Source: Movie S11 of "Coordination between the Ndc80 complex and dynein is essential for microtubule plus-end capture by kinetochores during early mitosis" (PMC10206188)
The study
The authors ask how kinetochores are first captured by microtubules, using human cells lacking Ndc80 or other kinetochore proteins, and an in vitro assay with purified proteins.

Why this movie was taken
It belongs to the in vitro part; no cells are present. Purified human dynein (a microtubule motor) and Ndc80-9D bonsai (a shortened, GFP-tagged Ndc80 complex with a phosphomimetic Hec1 subunit, standing in for the Aurora B-phosphorylated form) are immobilised together on a coverslip. Taxol-stabilised, rhodamine-labelled microtubules are added in solution and imaged by TIRF microscopy with 560 nm excitation. Single panel, greyscale: bright rods are microtubules; dynein and Ndc80 are not visible in this channel. Companion movies use dynein alone or dynein plus wild-type Ndc80. Playback is 15 times faster than real time; no clock is printed and the frame interval is not stated. Scale bar 5 µm. Identification rests on the caption and file number; the frames carry no label.

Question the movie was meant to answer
How do microtubules behave on a surface carrying both dynein and phosphomimetic Ndc80, and do they move?

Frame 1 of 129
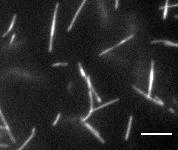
Stabilised microtubules have settled onto a coverslip carrying two kinds of kinetochore-associated partner, neither visible in this channel. Dynein is an ATP-driven motor that steps toward the microtubule minus end, so when it is fixed to glass it should push a filament along with the plus end leading. Ndc80 has no motor activity. It grips the lattice through the calponin-homology domains of Hec1 and Nuf2, helped by Hec1's basic tail. Aurora B phosphorylation adds negative charge to that tail, and in other work it weakens binding to the acidic tubulin surface. The 9D form mimics this, so the test is whether weakly gripping Ndc80 lets dynein move microtubules or acts as a tether or brake.

At this moment the surface is capturing microtubules well: many sharp rods, roughly 1 to 8 µm long, lie within the thin TIRF layer at all angles. A few faint, blurred filaments are probably in solution or only loosely held. Brighter stretches and the branched group near the centre suggest overlapping filaments, and the bends there could reflect uneven anchoring or crossing neighbours. Taxol suppresses growth and shrinkage, so later displacement would point to transport or loose diffusion. One frame cannot show whether dynein is working.

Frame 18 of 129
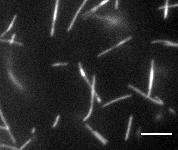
Dynein is probably working here: several microtubules slide lengthwise while others stay put. The long upright filament near the upper left advances about 2.5 µm along its own axis, progressing across the interval, and the rod beside the central group travels about 2 µm away from it. Other filaments creep less than 1 µm, in different directions. Stationary neighbours argue against flow or stage drift, and persistent axial motion fits motor-driven gliding better than diffusion. Each moving filament presumably leads with its plus end, though polarity is unmarked.

The immobile microtubules may be held by Ndc80-9D, inactive dynein or nonspecific sticking; this movie alone cannot separate these. The central group now resolves into separate crossing filaments: the curved one's upper part swings off its neighbour while its lower end stays anchored, suggesting sparse attachments. Meanwhile, the surface is still capturing filaments, as a blurred microtubule at the left sharpens across a short bound rod.

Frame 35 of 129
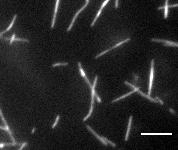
Dynein keeps driving gliding, and one microtubule now shows that motor force can meet a fixed obstacle. The filament right of the long upright one buckles progressively into an S while its lower tip stays put, as expected if dynein pushes the lattice toward a pinned, probably plus, end. What pins it, Ndc80-9D, inactive dynein or the glass, is unresolved, and looser thermal bending is a weaker alternative.

Elsewhere the upright filament slides about 1.4 µm further toward its upper end, and the rod beside the central group advances about 1.5 µm, crossing a diagonal microtubule that itself slides the other way. Near the bottom, a bright segment proves to be two overlapping filaments, as one glides out about 1 µm past the other. Several rods remain still, so grip varies locally.

Capture succeeds just right of the S-shaped filament, where a bright newcomer pivots downward and its blurred lower tip sharpens by about frame 26, probably as it gains attachments. It fails elsewhere: the blurred, curved filament at the left and another near the top leave the TIRF layer without binding stably.

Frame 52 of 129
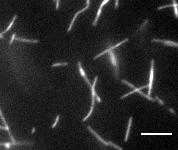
Dynein continues to glide microtubules over the Ndc80-9D surface, and drag seems to vary with time as well as place. The upright filament slides about 3 µm along its axis, roughly twice its advance over the previous, equal number of frames, perhaps because a resisting attachment let go or more motors engaged. At the left, a filament glides about 1.5 µm across a short bound rod that stays put, so crossing microtubules need not block transport. The rod right of centre moves a similar distance over the diagonal filament, reaching a stationary upright neighbour.

The S-shaped microtubule's bend sharpens while its lower tip remains pinned, favouring compression over thermal bending. Its right-hand neighbour also bends near a nearly stationary tip, so motors may be compressing it too. Near the upper right, a rod shifts sideways about 1.6 µm, suggesting loose attachment rather than axial gliding. A blurred filament comes partly into focus beside a bound one, probably being captured, though its far end remains faint.

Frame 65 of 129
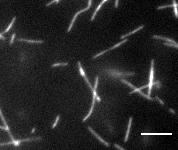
Dynein now engages a freshly captured microtubule: the faint filament above the long diagonal rod probably settles into the TIRF layer within a few frames, then slides about 1 µm along its own axis until it lies beside that stationary rod. Capture can therefore lead straight into transport on this surface. It can also fail: the blurred filament below the rod, which I judged was being captured, instead swings and moves away, still out of focus.

Crossings keep yielding to motor force. The rod right of centre advances another 1.6 µm and passes the upright neighbour, its leading tip blurring as if lifted off the glass. The left filament clears the short rod, and the lower pair separates completely.

Pinning also differs. The S-shaped filament's tip still holds, but its right-hand neighbour's tip shifts about 0.8 µm upward and its bend relaxes, suggesting a resisting attachment let go. Whether that attachment was Ndc80-9D remains unknown.

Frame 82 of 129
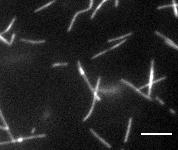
Dynein still transports microtubules over the Ndc80-9D surface, but binding proves reversible even for filaments that looked firmly held. The short rod below and left of the central group, sharp and still earlier, abruptly blurs and leaves the TIRF layer, perhaps because so short a lattice has few attachments.

Elsewhere the newly captured filament glides about 2 µm further, past the end of the stationary diagonal rod, so its transport is sustained. The rod crossing the upright filament advances roughly 1.2 µm and its leading tip returns to focus, consistent with climbing over and re-engaging the surface. By contrast, the left filament that cleared the short rod now creeps only about 0.4 µm, so passing an obstacle does not guarantee fast gliding.

At lower left, a bright spot moves about 0.6 µm along with its filament, away from the crossing, so it probably rides on that lattice. The S-shaped filament's tip remains pinned. A blurred filament swings beside the central group without settling, possibly tethered near one end.

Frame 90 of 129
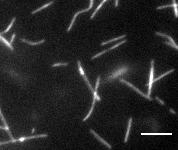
Dynein-driven transport continues, and the recently captured filament keeps its direction. It slides about 1.1 µm further toward the lower end of the long diagonal rod beside it, as expected of a fixed-polarity filament on minus-end-directed motors, so its leading end is presumably the plus end. The diagonal rod itself moves only about 0.1 µm. Two nearly parallel neighbours about a micrometre apart therefore differ roughly tenfold in speed, perhaps through motor number or resisting attachments; whether Ndc80-9D contributes is unknown.

The rod crossing the upright filament also advances steadily, about 1.7 µm more, its rear clearing the diagonal filament it had crossed. At lower left the bright spot and its filament's tip advance together by about 0.3 µm, strengthening the idea that the spot rides the lattice.

Motor force also meets resistance. At the left, the filament that cleared the short rod bows between two nearly fixed ends, and at upper right one of two overlapping filaments bends away while its outer tip stays nearly fixed. Both fit compression against a held end. The blurred filament moves away from the central group, weakening my tether idea, and brightens without settling.

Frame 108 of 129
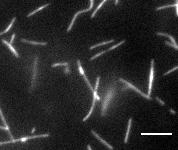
Dynein gliding persists, and the recently captured filament makes a sustained run, sliding another 2 µm or so in the direction it has followed since landing and slowing near the end of the interval. Its leading end is now level with the lower end of the diagonal rod, which creeps about 0.3 µm the same way. A run this long and unidirectional fits motor transport better than diffusion along the axis, which would wander back and forth.

The rod crossing the upright filament clears it completely, its rear end advancing about 3 µm while that neighbour stays fixed, so a crossing microtubule does not hold it. At the left, the bright filament glides about 1.6 µm past the short bound rod, and an upper-left rod slides about 1 µm along its axis. Just to the right of the short rod, the bowed filament straightens early with one end fixed, perhaps as compression is released, or simply through thermal bending.

The S-shaped filament stays pinned. The large blurred filament returns toward the central group but still fails to bind.

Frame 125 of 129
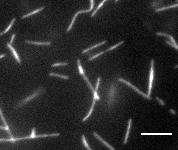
Dynein still moves microtubules over the Ndc80-9D surface, and the surface still captures new ones. The blurred filament at the short rod left of the central group sharpens, pivots below that rod and settles nearly alongside it, probably as it gains attachments. It then shifts about 0.6 µm along its axis, so it may already be engaging motors.

The filament captured earlier nearly stalls, then advances about 1.2 µm in the same direction. This supports directed transport interrupted by a pause, perhaps from a resisting attachment or changing motor engagement. At the left, the filament that had bowed and straightened slides on by about 0.8 µm, as if a hold on it had let go.

At lower left, the filament glides about 1.7 µm and carries its bright spot most of that distance, to a short stationary rod. Near the bottom, two neighbours slide opposite ways, consistent with opposite polarities rather than flow. The S-shaped filament stays pinned, and a large blurred one swings without settling. Transport and strong holding thus coexist, but this movie alone cannot assign the holding to Ndc80-9D.

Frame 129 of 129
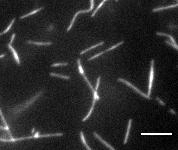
Dynein is still gliding microtubules when the movie ends. Over this last short step, the lower-left filament and its bright spot advance together by about 0.6 µm, at least as fast as before. The spot passes the short upright rod, which stays put. This confirms that the spot rides the moving lattice, and this contact does not stop its transport.

The filament captured earlier keeps sliding its usual way by about 0.3 µm. An upper-left rod slides about 0.3 µm and an upper-right one about 0.4 µm, both roughly opposite to the lower-left filament, so flow or stage drift remains an unlikely explanation. The S-shaped microtubule stays pinned, while a blurred filament near the central group leaves the TIRF layer and another stays blurred without binding.

Phosphomimetic Ndc80 therefore does not abolish dynein gliding, though immobile filaments persist. Whether it slows gliding, and whether phosphorylation matters, requires the dynein-alone and wild-type Ndc80 movies.

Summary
Surface-bound dynein is the likely force generator: it steps toward the minus end, so a microtubule it drives should lead with its plus end. Ndc80-9D can only grip. No clock is shown, so times are frame numbers; each exposure is held for about four frames, leaving 31 time points. The surface captured microtubules from frame 1, and by frame 18 several were sliding lengthwise in different directions. One rod left the central group, crossed two neighbours and had travelled about 13 µm by frame 108. Another filament buckled into an S by frame 35 with its lower tip pinned; it stayed bent to the end, the bend deepening slightly. A microtubule captured by frame 56 glided about 8 µm in one direction to the end, with one near-stall at frames 108-116. Binding remained reversible: a short rod detached around frame 73, and another filament was captured by frame 125. The long diagonal rod crept about 2 µm over the movie, while a few others, including the bright upright rod at the right, stayed fixed.

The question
Microtubules do move on a surface carrying dynein and Ndc80-9D: they glide along their axes throughout the movie. Neighbours moving in opposite directions beside fixed ones argue against flow or drift. Behaviour is mixed, with gliding, slow creep, pinning, buckling and detachment. The companion movies put this between two extremes. With dynein alone most filaments in a crowded field travel far, and with wild-type Ndc80 most stay put and a few creep. Images about 35 frames apart correlate at 0.47 with dynein alone, 0.70 here and 0.91 with wild-type Ndc80. This fits wild-type Ndc80 holding microtubules against dynein and the phosphomimetic form holding them less. It rests on one field per condition, with different filament densities and no readout of motor or Ndc80 amounts on the glass. The movie does not show which molecule pins any given filament.

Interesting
1. The captured filament and the diagonal rod lie side by side and move the same way, yet in frames 56-129 one covers about 8 µm and the other about 1 µm. Motor number, filament length or local Ndc80-9D drag could each explain this. I am confident of the difference only. Polarity-marked microtubules, with Ndc80-9D titrated and its GFP imaged alongside, would test for drag.

2. Transport is stop-and-go. The lower-left filament's bright spot moves about 0.6 µm in frames 82-108 but about 2 µm in frames 108-129. The left filament slows after frame 65, bows by frame 90, straightens by frame 95 and later slides on, as if a held end let go. Resisting attachments that break are probable, but they could be Ndc80-9D, inactive dynein or glass. Washing out ATP, which should stop stepping, would show how much movement is motor-driven.

3. The S-shaped filament's bend grows and never relaxes. Thermal bending would fluctuate, so it is probably compressed and then held at several points, by stalled motors, Ndc80-9D or glass. I am moderately sure. Severing it with a laser would show whether it straightens, and GFP imaging whether Ndc80-9D lies at the holding points.

